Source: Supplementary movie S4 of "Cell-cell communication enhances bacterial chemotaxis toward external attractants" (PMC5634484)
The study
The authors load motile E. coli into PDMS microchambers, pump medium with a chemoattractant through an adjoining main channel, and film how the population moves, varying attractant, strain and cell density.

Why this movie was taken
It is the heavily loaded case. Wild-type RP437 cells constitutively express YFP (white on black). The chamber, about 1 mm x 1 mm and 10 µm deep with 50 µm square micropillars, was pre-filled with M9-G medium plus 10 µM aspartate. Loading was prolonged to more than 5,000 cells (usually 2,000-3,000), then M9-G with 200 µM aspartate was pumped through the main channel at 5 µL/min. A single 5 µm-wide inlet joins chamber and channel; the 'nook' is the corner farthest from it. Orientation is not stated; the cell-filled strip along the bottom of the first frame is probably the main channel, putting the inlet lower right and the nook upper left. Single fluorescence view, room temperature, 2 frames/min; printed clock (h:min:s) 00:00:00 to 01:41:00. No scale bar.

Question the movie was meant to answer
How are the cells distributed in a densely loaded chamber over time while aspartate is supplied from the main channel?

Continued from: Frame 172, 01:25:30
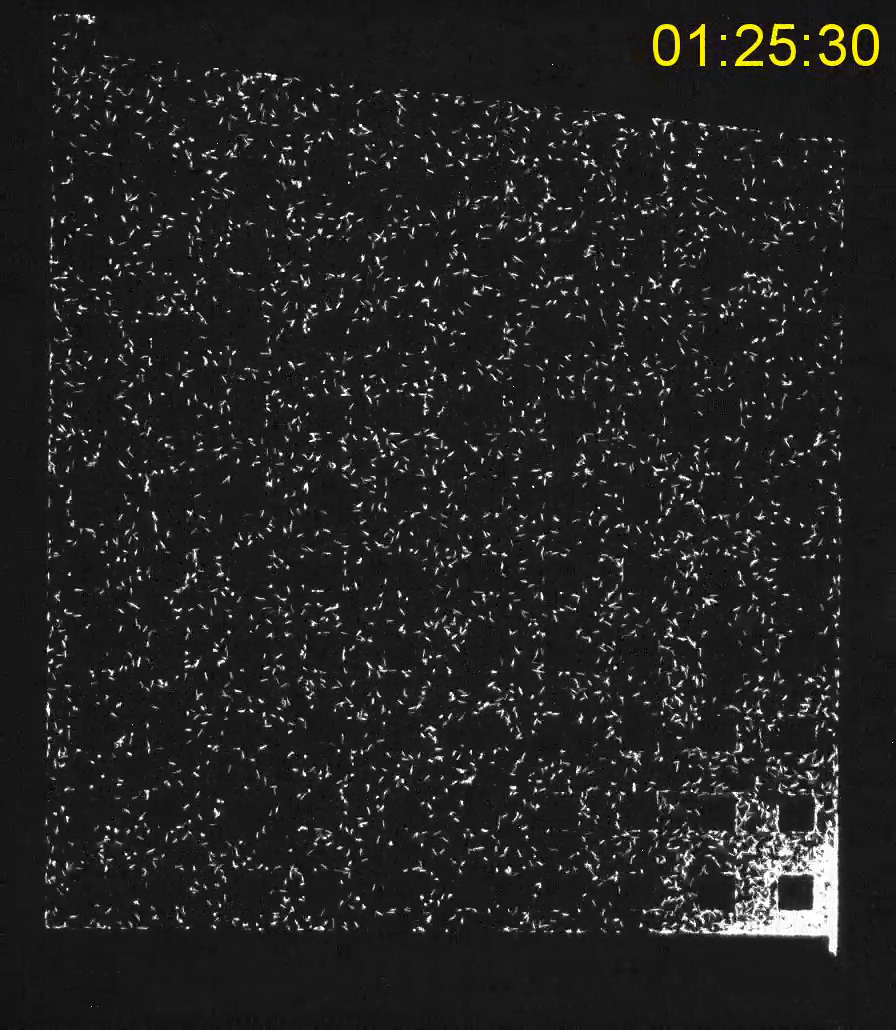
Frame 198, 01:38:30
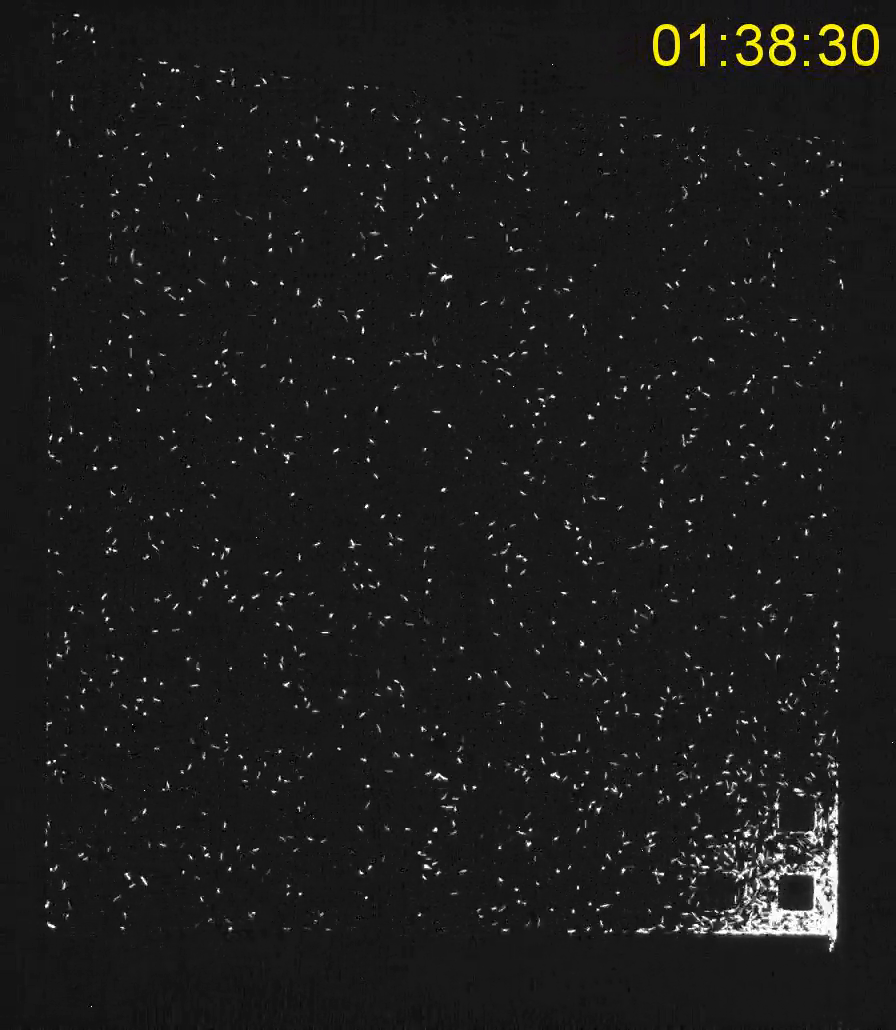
The population is now draining out of the chamber, probably through the inlet into the main channel. Cells thin steadily from nook to mid-chamber, to about a quarter of their density at 85.5 min, yet the crowd at the inlet does not grow to match. It shrinks and loosens instead: its nearly solid part falls by about a third, and by 98.5 min individual cells and gaps show around the last pillar, while the inlet mouth holds fewer cells.

Recruitment and retention alone should have enlarged the crowd, so escape now looks likely. Cells climbing toward the aspartate source probably swim through the inlet and are swept off by the flow, although no exits are resolved and the brightest core still cannot be counted. In the paper's companion movie of a less crowded wild-type chamber, the inlet crowd likewise vanishes as the chamber empties. Photobleaching fits poorly, because the remaining cells are still bright.

The crowd still falls off steeply within about two pillars, so the attraction persists. Its reach has stopped shortening since about 91 min, perhaps because fewer cells now consume incoming aspartate.

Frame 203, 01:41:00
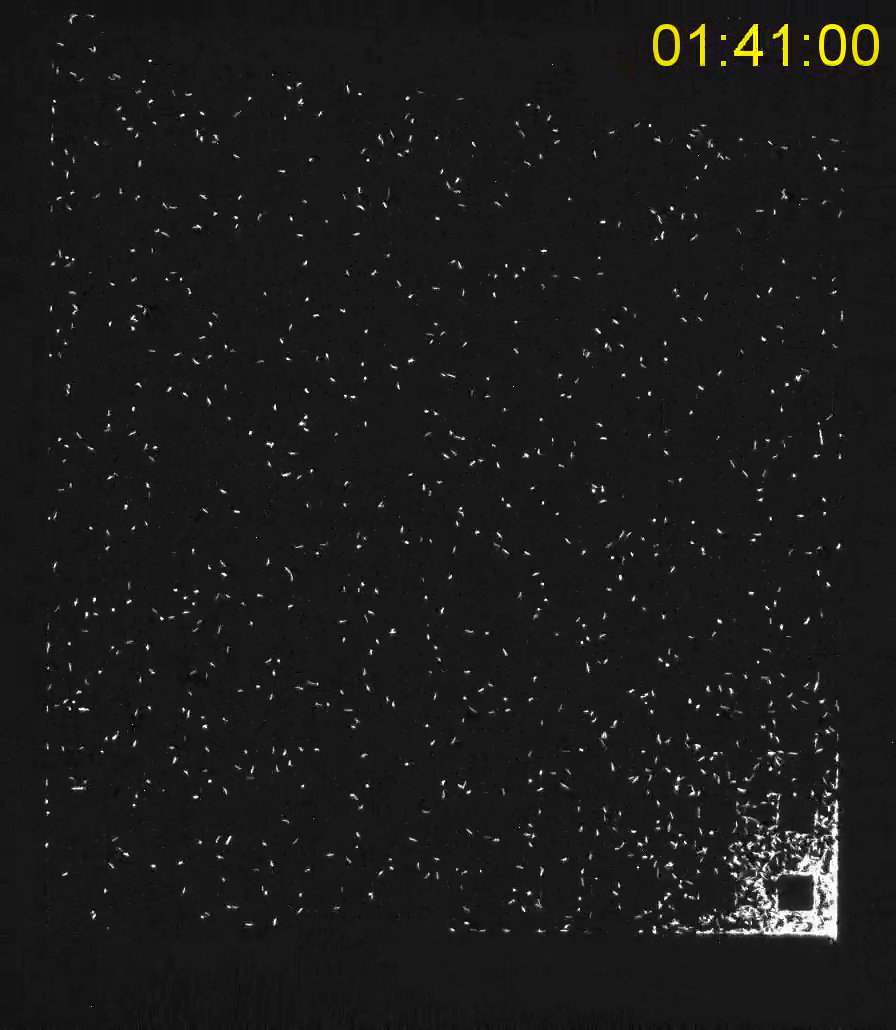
The population is holding its crowd at the presumed inlet with little net change: cells still pack the walls and the last pillar, and their density falls steeply within about two pillars. The crowd's edge and the number of cells in the inlet mouth fluctuate between half-minute frames, as expected of swimmers exchanging with the sparse chamber. Beneath those fluctuations the crowd is still slowly loosening, and the chamber beyond it has thinned a little more, which fits continued loss through the inlet.

Persistence without spreading means the cells are still reading a local, renewed cue, probably aspartate that they consume close to where it enters. Over the whole movie, the dense population went from even, to the nook, back to near evenness, then to the inlet. Constant supply alone does not explain that reversal; the cells probably changed their chemical surroundings, most likely by secreting an attractant early and consuming aspartate late, but the movie reports neither chemical.

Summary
A confined *E. coli* population swims by run and tumble. From other work, Tar senses aspartate and, through CheA and CheY-P, lengthens runs up a gradient, while methylation adapts the cells to background; the cells also consume aspartate. YFP shows where cells are, not what they sense. Cells began nearly even (0 min), left the presumed inlet and gathered in the nook by 4 min, most densely at 8-10 min. They held that gradient through 17-30 min, while the nook corner slowly loosened along the walls. They then re-expanded, and the sparse zone around the inlet shrank until it closed at about 60 min. Lanes on the inlet side briefly overshot (61-62.5 min), density was nearly even at 64-65 min, and by 69 min cells favoured the inlet. By 75 min they packed its mouth, and by 85.5 min they formed a compact crowd while the other lanes had lost nearly half of their cells. The chamber kept thinning and the crowd persisted to 101 min, shrinking rather than growing, so cells probably escaped into the channel. Consumption probably steepened the late inlet gradient; a secreted attractant is the likeliest early inward cue, but it is not seen.

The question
The movie answers the descriptive question clearly: a dense population does not settle at the source at once. It moves from even (0 min) to the nook (4-30 min), back across most of the chamber (43-65 min), then to the inlet (from about 69 min, compact at 85.5 and 101 min). It answers only partly why. The inlet position is inferred, though the flushed channel strip and the late crowd entering a narrow mouth support it. The chemical fields are unseen. The paper's companion movies help: with fewer wild-type cells in an aspartate gradient, the crowd goes to the inlet within minutes and the chamber nearly empties in about 10 min, and Δtsr cells form no nook crowd and drain slowly. Crowding and Tsr therefore probably matter, and a repellent in the medium is unlikely, although these are single movies whose loading and conditions may not match exactly. The authors' caption says the cells here follow a signalling molecule instead of aspartate; the images fit that but cannot identify the molecule. The brightest crowd cannot be counted.

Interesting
First, the sparse zone around the inlet retreated at roughly 15 µm per minute (43-56 min), then closed about three times faster and overshot. An inward cue may have faded slowly and then been outweighed by aspartate. I am confident of the two speeds, but not of the cause. In other work, a secreted Tsr-sensed attractant, autoinducer 2, gathers *E. coli*, and its build-up appears to disperse them again (PMC5056481). Pumping medium without aspartate through equally crowded chambers, and testing Δtsr and Δtar strains at this loading, would separate the cues.

Second, the inlet crowd tightened from about three pillar rows (75 min) to mainly the last pillar (85.5 min). Consumption may shorten the gradient as cells gather; I am moderately confident. Non-metabolised α-methylaspartate should prevent this shortening if consumption is responsible, and an aspartate sensor could map the gradient.

Third, lanes far from the inlet fell from 75 min to about an eighth of their density by 101 min, while the solid part of the inlet crowd peaked at about 82 min and then shrank. Chemotaxis may carry cells out into the flow. Loss is likely, but exits are unresolved, and reduced motility or death is not excluded. Fast imaging of the inlet and counting cells downstream would test this.

